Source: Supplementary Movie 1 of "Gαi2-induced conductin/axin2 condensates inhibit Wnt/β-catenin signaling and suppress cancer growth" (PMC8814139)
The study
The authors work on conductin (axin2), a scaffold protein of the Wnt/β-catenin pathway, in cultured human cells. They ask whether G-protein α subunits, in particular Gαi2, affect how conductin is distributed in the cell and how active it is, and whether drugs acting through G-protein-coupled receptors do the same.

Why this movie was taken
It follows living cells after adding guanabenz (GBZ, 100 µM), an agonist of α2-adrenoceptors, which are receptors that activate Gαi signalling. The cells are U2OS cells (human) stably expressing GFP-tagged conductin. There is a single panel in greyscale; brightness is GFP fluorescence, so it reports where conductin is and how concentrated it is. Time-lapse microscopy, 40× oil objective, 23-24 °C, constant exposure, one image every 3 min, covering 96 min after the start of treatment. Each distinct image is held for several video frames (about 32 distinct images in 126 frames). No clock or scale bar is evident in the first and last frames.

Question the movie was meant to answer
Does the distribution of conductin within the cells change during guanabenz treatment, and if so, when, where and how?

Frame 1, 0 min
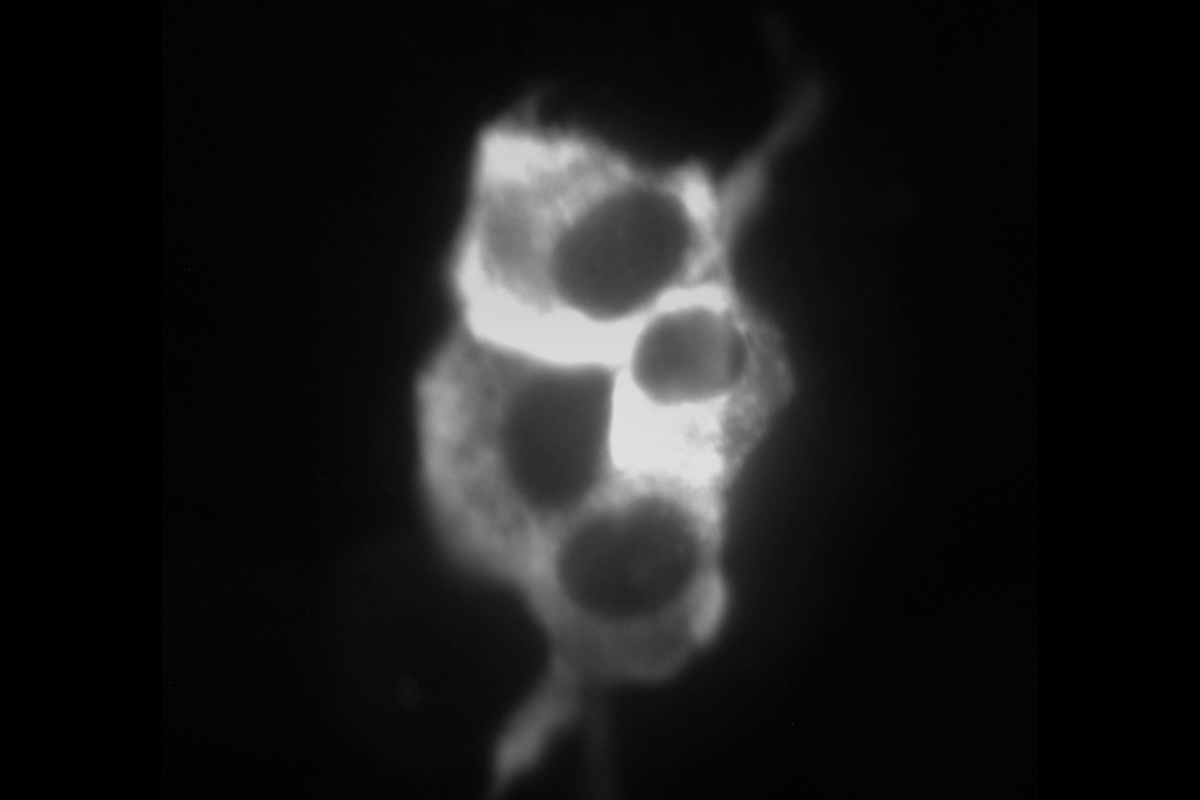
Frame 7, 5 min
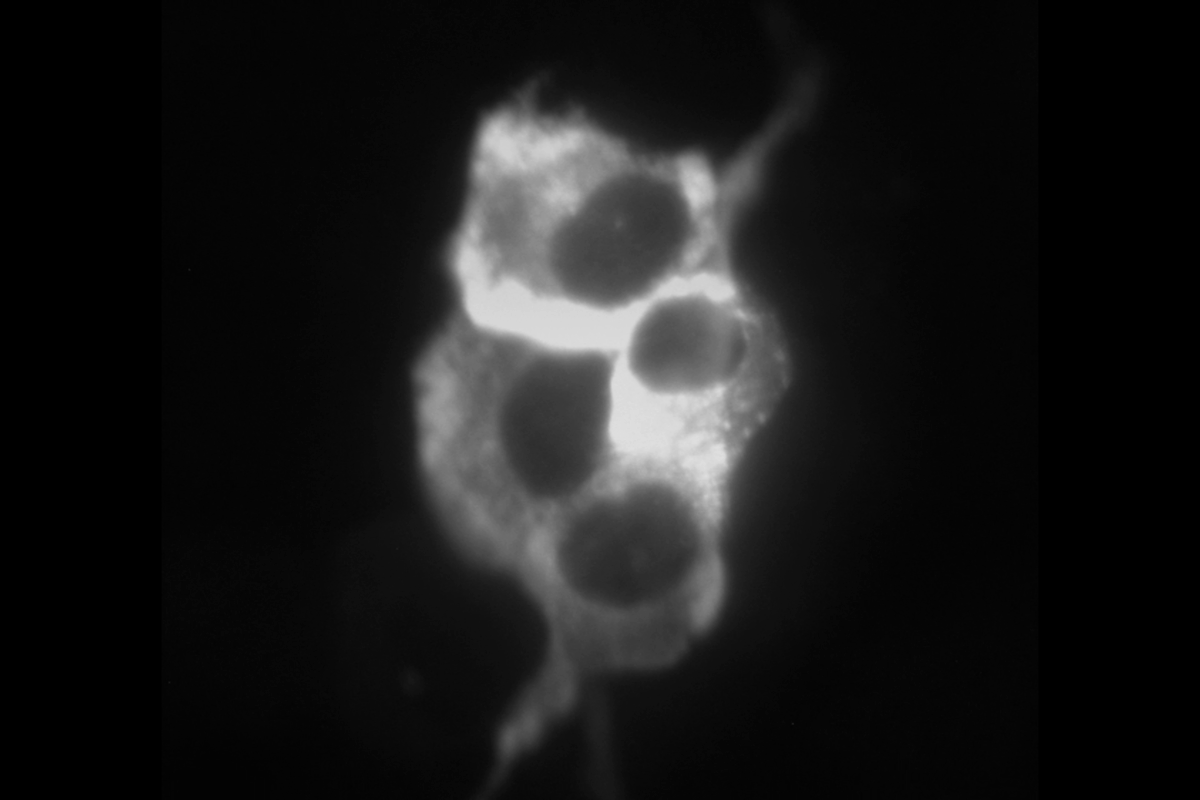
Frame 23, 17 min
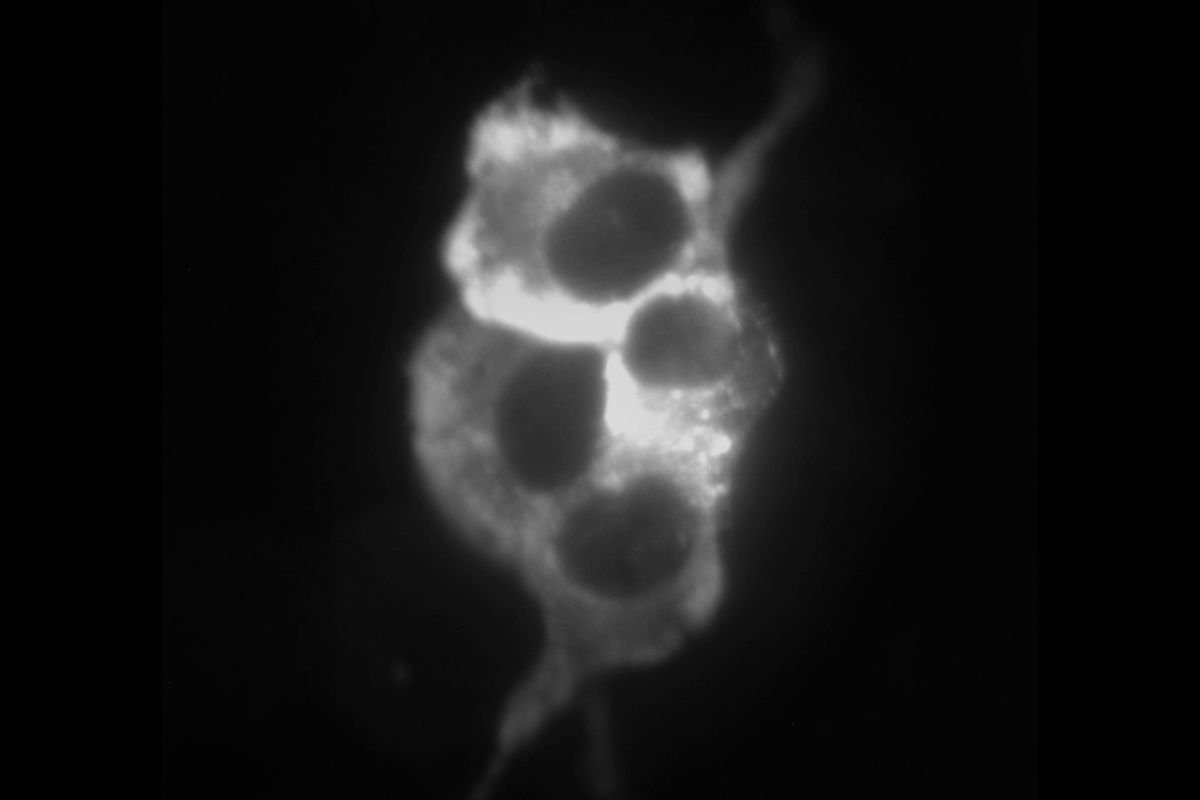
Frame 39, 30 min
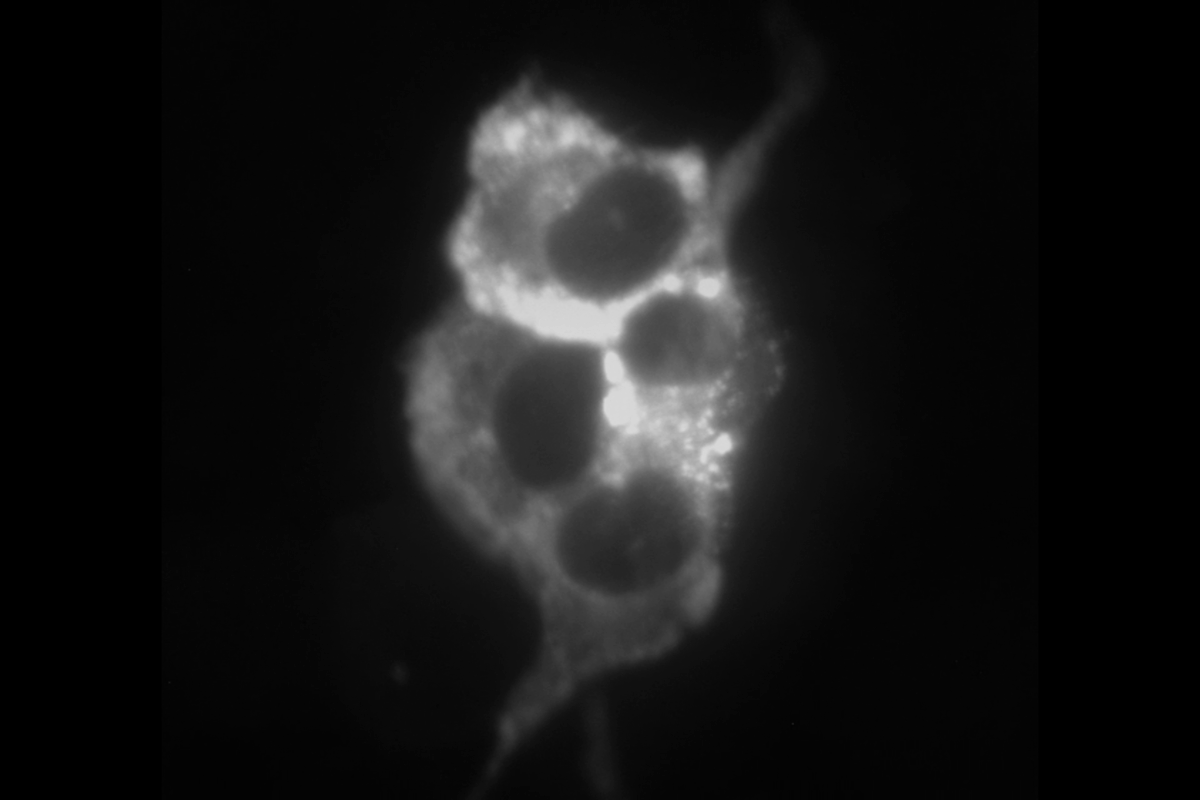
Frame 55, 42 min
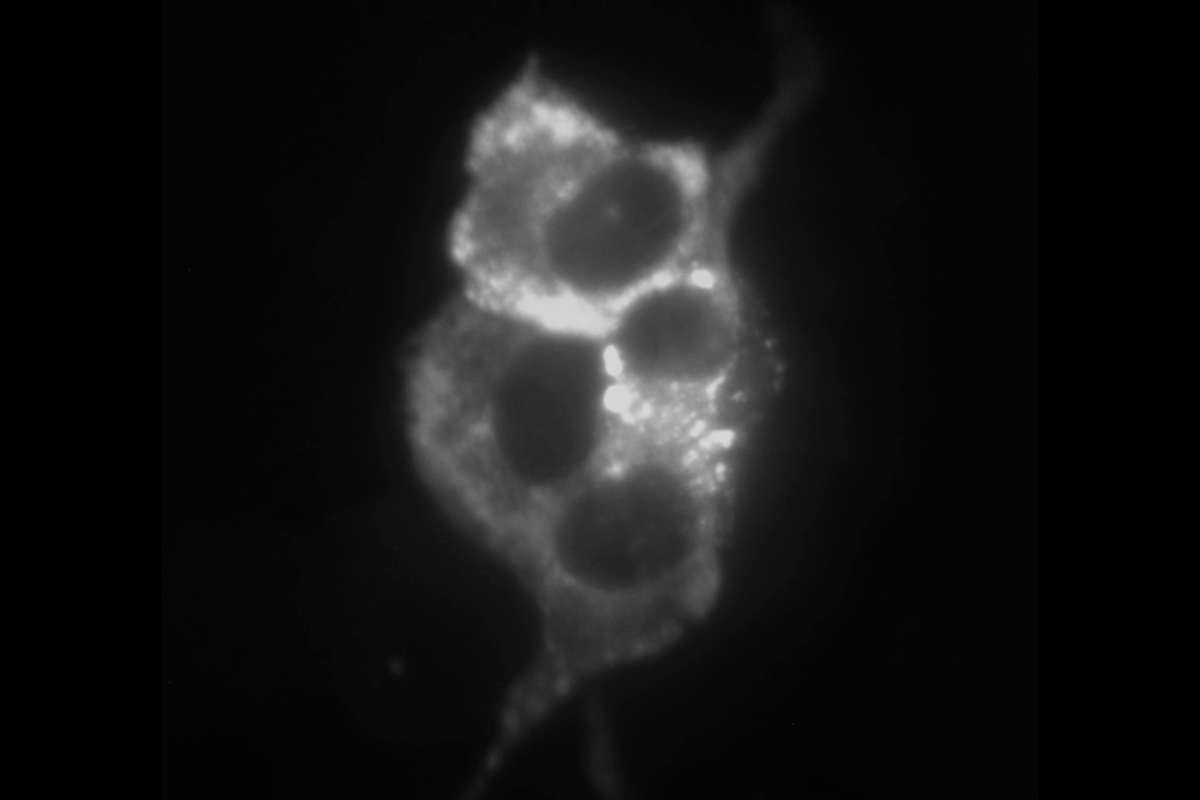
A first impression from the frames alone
Neighbouring cells in the same drug bath switch to puncta up to about an hour apart, in an order that conductin level alone does not explain. Seen: puncta are clear in the central cell by 17 min, the upper cell turns granular at about 28-30 min, the dim lower cell shows dots at about 46-55 min, and the left cell, which began brighter than the lower one, shows clear puncta only at 61-68 min. Inference: drug arrival should be nearly simultaneous, so each cell probably has its own lag, set by receptor or Gαi2 level, competing RGS partners, cell-cycle stage or a nucleation delay. A simple concentration threshold predicts that the left cell precedes the lower cell, and it does not. Cell thickness could bias detection, because dots show more easily in thin cytoplasm.

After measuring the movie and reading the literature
Neighbouring cells form conductin dots at different times
In one clump of four cells given guanabenz together, conductin gathers into visible dots within minutes in the brightest cell but only after about an hour in another, yet this single movie cannot show that anything beyond conductin amount, cell shape and detectability sets the order.

First, what could not be tested or went against the claim. There is one field, four cells, no vehicle movie and no readout of receptor, Galphai2 or cell cycle. The decisive detection test came out against the idea that order departs from conductin level.

What is seen: in 4 of 4 touching cells diffuse conductin becomes punctate, at different visible times. The central cell has dots in its thin margin within minutes and breaks upward by about 9 min or before, the floor of the fit. The upper cell breaks at 27-39 min, the lower body at about 36 and the left at 57-60. By half-rise the spread is only about 30 min. A dot-free nucleus stays flat and the left nuclear edge does not sharpen, so a focus jump is an unlikely cause there, though a spot in a dim neighbour does sharpen.

The two brightest cells go first. The only exception to brightness order is one pair: the lower cell, about half as bright as the left, seems to start earlier. That gap is about 20 min by break-point, 3-12 min by shared relative thresholds, zero at one absolute threshold and reversed at a higher one. The left break-point also depends on fit range. When I pasted early lower-cell dots into the left cell, only 25-32% passed its criterion. When I pasted the whole lower-cell time course, true break 36 min, into the left cell's texture, it appeared to start at 54 min (46-65), indistinguishable from the spot-free control at 63 and the real left cell at 60. The left cell could therefore have started as early as the lower one without showing it. The movie does not show that it did.

The most economical reading is nucleation and growth, with local conductin, membranes, chance and optics setting visible lag; the cause is inferred. Brightness predicts onset within the upper cell but not significantly by the relative measure within the left or lower cells, and the central cell shows the opposite trend. Cooling remains an open rival: some untreated cells condense at 23 C and nearly all at 4 C.

The source shows the pair in Supplementary Fig 12c without remark, and plots percentages of cells, not onset times. The nearest known result is the broad lag distribution of NELF condensates in living cells. What is left is a small new example of a known kind. A confocal onset study with a vehicle control would be needed for more.

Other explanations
These overlap, so the numbers need not sum to 100. 
1. Detection bias alone accounts for lower-before-left (about 65% for that pair). FOR: checks. AGAINST: dots scaled to the left cell's brightness are detected 55-63% of the time and shift the absolute break to 51 min (34-56), so larger dots could have been partly seen. It does not explain why the brightest cells are first. 
2. Cell-intrinsic lag from receptor, Galphai2, RGS partners or cell cycle (about 12% as main cause). FOR: Galphai2 knockdown blocks GBZ-induced condensation in HEK293 (Supp Fig 12b). AGAINST/missing: no readout in the movie, and its only cell-pair evidence failed a check. 
3. Cooling rather than drug sets the onset clock (about 15%). FOR: untreated cells at 23 C have condensates in about 17% and at 4 C in over 90% of cells (bar heights read by eye, Supp Fig 12f); filming at 23-24 C. AGAINST: GBZ raises the fraction roughly 2-3-fold at 23-24 C. No vehicle movie exists, so untested. 
4. Focus drift or clipping makes the whole stagger (under 10%). FOR: clipped central body, dim-cell spot sharpens. AGAINST: steady left nuclear edge, dots grow and fuse. 
5. Uneven drug arrival (under 5%): cells touch. Inference.

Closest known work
NEAREST: PMC10427612 (opened): NELF-GFP in living stressed HeLa cells; lag times to condensate growth are broadly distributed, called a hallmark of nucleation and growth, with dependence on expression level. Same kind of phenomenon; different protein, trigger and compartment. What is left as new is only that visible conductin puncta under GBZ are also staggered, in 4 cells of one field. 
PMC8814139 (source; opened): same movie; concentration, membrane and temperature effects; no onset comparison between cells. 
PMC8368079 (opened): mutant huntingtin in yeast; a threshold concentration, but only 82% of cells above it form inclusions. 
PMC10055258 (opened): death-fold proteins assemble stochastically over a range of concentrations because of nucleation barriers. 
PMC5249069 (opened): live GFP-TNKS1 degradasomes after tankyrase inhibitor, onset under 0.5 h, averaged puncta per cell; passages read do not compare onset between cells. 
PMC4773256 (opened): tankyrase-inhibitor axin puncta by immunofluorescence in passages read. 
PMC6751202 (opened): axin/conductin distribution difference is independent of expression level; no drug kinetics in passages read.

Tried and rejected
Tests the claim needs and could not be run: true concentration or thickness (single widefield plane, clipped), vehicle control, Galphai2/receptor/cell-cycle readout, replicate fields. 
Test run and against the claim: time-course transplant. Limits: left texture after 51 min was made by resampling its 30-51 min images, and the relative break-point fails its own no-spot control (18 min). 
Rejected measures: back-tracked single-dot onsets, since the lower cell's edge baseline (0.10-0.11) sits at the threshold; pooled patch correlation, -0.10 relative and -0.57 absolute, each biased by its ruler; first Gaussian injection, too weak to inform. Focus jump at left-cell onset: not supported.

